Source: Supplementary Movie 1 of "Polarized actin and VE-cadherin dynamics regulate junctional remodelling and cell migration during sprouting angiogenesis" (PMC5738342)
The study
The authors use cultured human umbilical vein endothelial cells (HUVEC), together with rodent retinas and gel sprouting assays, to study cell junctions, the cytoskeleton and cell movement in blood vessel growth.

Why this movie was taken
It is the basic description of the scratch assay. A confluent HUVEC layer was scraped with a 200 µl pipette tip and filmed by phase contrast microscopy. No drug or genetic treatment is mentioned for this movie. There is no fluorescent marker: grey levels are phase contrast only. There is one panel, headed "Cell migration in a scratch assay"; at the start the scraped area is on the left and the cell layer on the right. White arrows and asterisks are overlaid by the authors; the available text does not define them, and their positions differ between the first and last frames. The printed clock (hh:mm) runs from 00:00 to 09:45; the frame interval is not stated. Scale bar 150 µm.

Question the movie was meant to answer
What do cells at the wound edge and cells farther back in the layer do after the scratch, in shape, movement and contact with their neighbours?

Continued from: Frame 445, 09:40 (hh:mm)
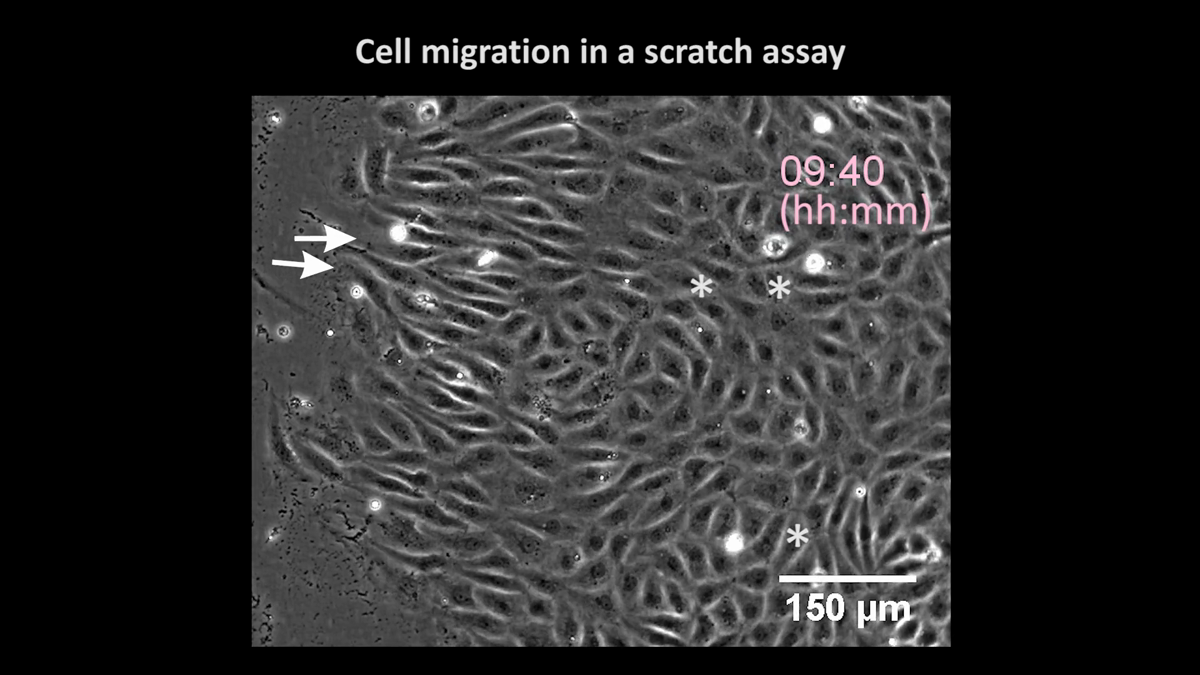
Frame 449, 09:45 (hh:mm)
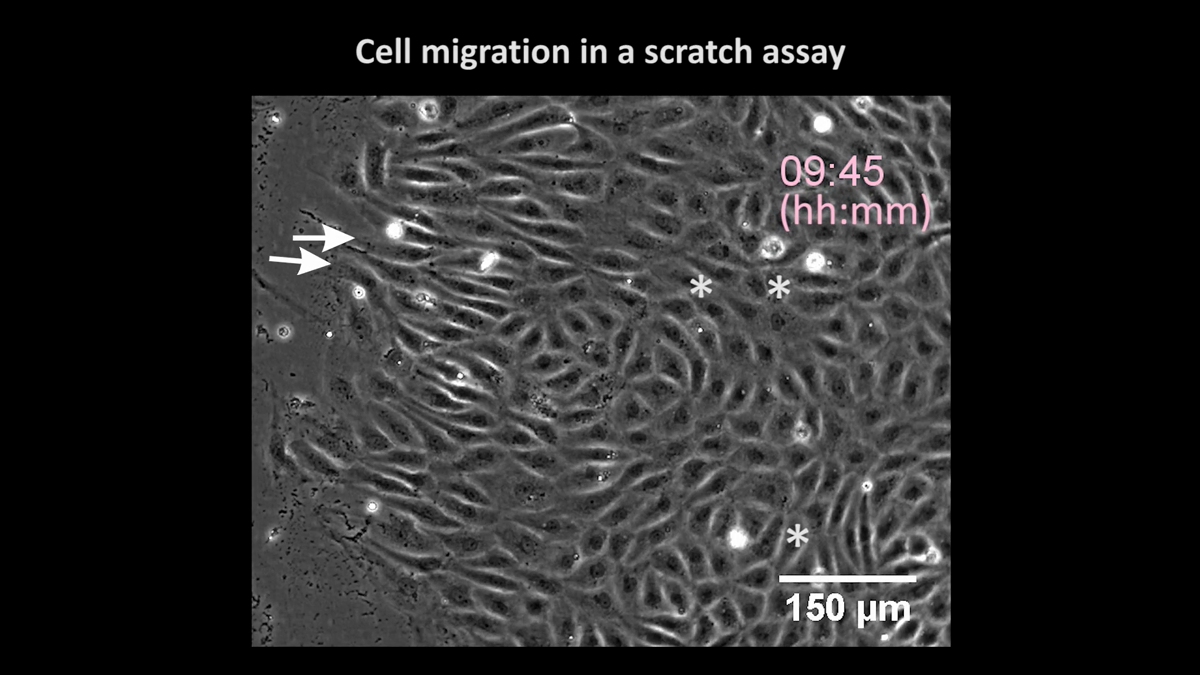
The edge cells are still crawling when the movie ends, with cell-free substrate left ahead of them. Over these five minutes the lower arrow-marked position gains about 4 µm and the upper 1-2 µm, in line with earlier speeds, and the undivided round cell moves about 5 µm obliquely forward. The bright body behind it slips back slightly, so cells between still stretch or slide. The round body beside the lower leader shifts another 2-3 µm toward the sheet, weak support for a pull from that cell. The asterisks and the rosette barely change.

The sheet therefore ends with elongated, wound-aligned cells in its front rows and for some 200–250 µm behind them, alignment fading with depth; the rosette and the deepest cells stay polygonal or point other ways. It stays continuous without a clear gap, so junctions probably remodel while holding. Persistent edge crawling, with recruitment that has spread deep but unevenly, explains the advance best; towing through junctions and followers' own crawling cannot be separated here.

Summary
HUVEC advanced into the scratch as a connected sheet driven mainly from its free border. Edge cells began advancing within 20 minutes and kept crawling to 09:45. The arrow-marked leaders covered about 250–265 µm toward the wound, averaging about 26–27 µm/h, and leaders at the lower margin roughly 300 µm. Speed that did not decline favours continuing protrusion and traction over elastic release alone. Faint fronts are probably lamellipodia, although phase contrast shows neither actin nor force.

Movement and shape change then spread backward. Cells 150–250 µm behind the front moved about 6 µm/h in the first hour but about 16–18 µm/h by 07:40–08:10, nearly matching the first rows. By 02:50 the front rows were parallel and wound-directed; by 09:45 alignment reached about 200–250 µm back, fading with depth. Recruitment stayed uneven: a rosette remained polygonal and some patches hardly advanced. From 04:05 the front grew uneven, and the faster stretch changed repeatedly between 05:10 and 09:40. Some edge cells contracted at 08:40 and respread by 09:40. No clear gap opened, so junctions probably remodelled while holding neighbours together. No completed division was identified, so spreading and rearrangement probably supplied most of the new coverage. Bare substrate remained at 09:45.

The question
The movie answers this largely for shape and movement. Edge cells elongate and advance persistently from the start; followers elongate and speed up later and in order of distance, as in other monolayers where motility spreads back from the leading edge (PMC7235313). In other HUVEC sheets, follower alignment also fades over about 250 µm (PMC4776176). Cells under the two deeper asterisks moved only about 40–50 µm woundward. The uppermost asterisk is not a reliable cell track: it drifts about 65 µm away from the wound while cells beneath it move woundward or along the wound.

Contact is less certain. The sheet looks continuous at 02:50, 05:40, 07:40 and 09:45, but unlabelled borders cannot show junction composition or neighbour exchange. Nor can the movie separate towing by leaders from followers' own crawling.

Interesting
1. The arrow-marked positions converge from about 120 to 27 µm apart along the border. Neighbouring leaders may be drawn together by contractile coupling, or steer through uneven traction. I am confident of the label convergence, but not of its cause. Traction force microscopy and laser cuts between the leaders would test this.

2. Between 04:05 and 08:40, cells beneath the uppermost asterisk slide about 45 µm along the wound with almost no net advance, while most followers move woundward. This local shear suggests streaming within the sheet. My confidence is moderate, because the cells sampled change as the label moves. Nuclear tracking with velocity mapping, with and without weakened VE-cadherin, would test it.

3. An edge cell collapses with a lobed, probably blebbing surface by 03:05 and travels with the front, undivided, for over six hours; deep cells round up in the same way, and one shrinks to a remnant. Death is the likeliest cause, with arrest or poor attachment possible. Persistence is sure, cause unproved. Live histone and caspase reporters would distinguish these, and ablating the edge cell would show whether the front needs it.

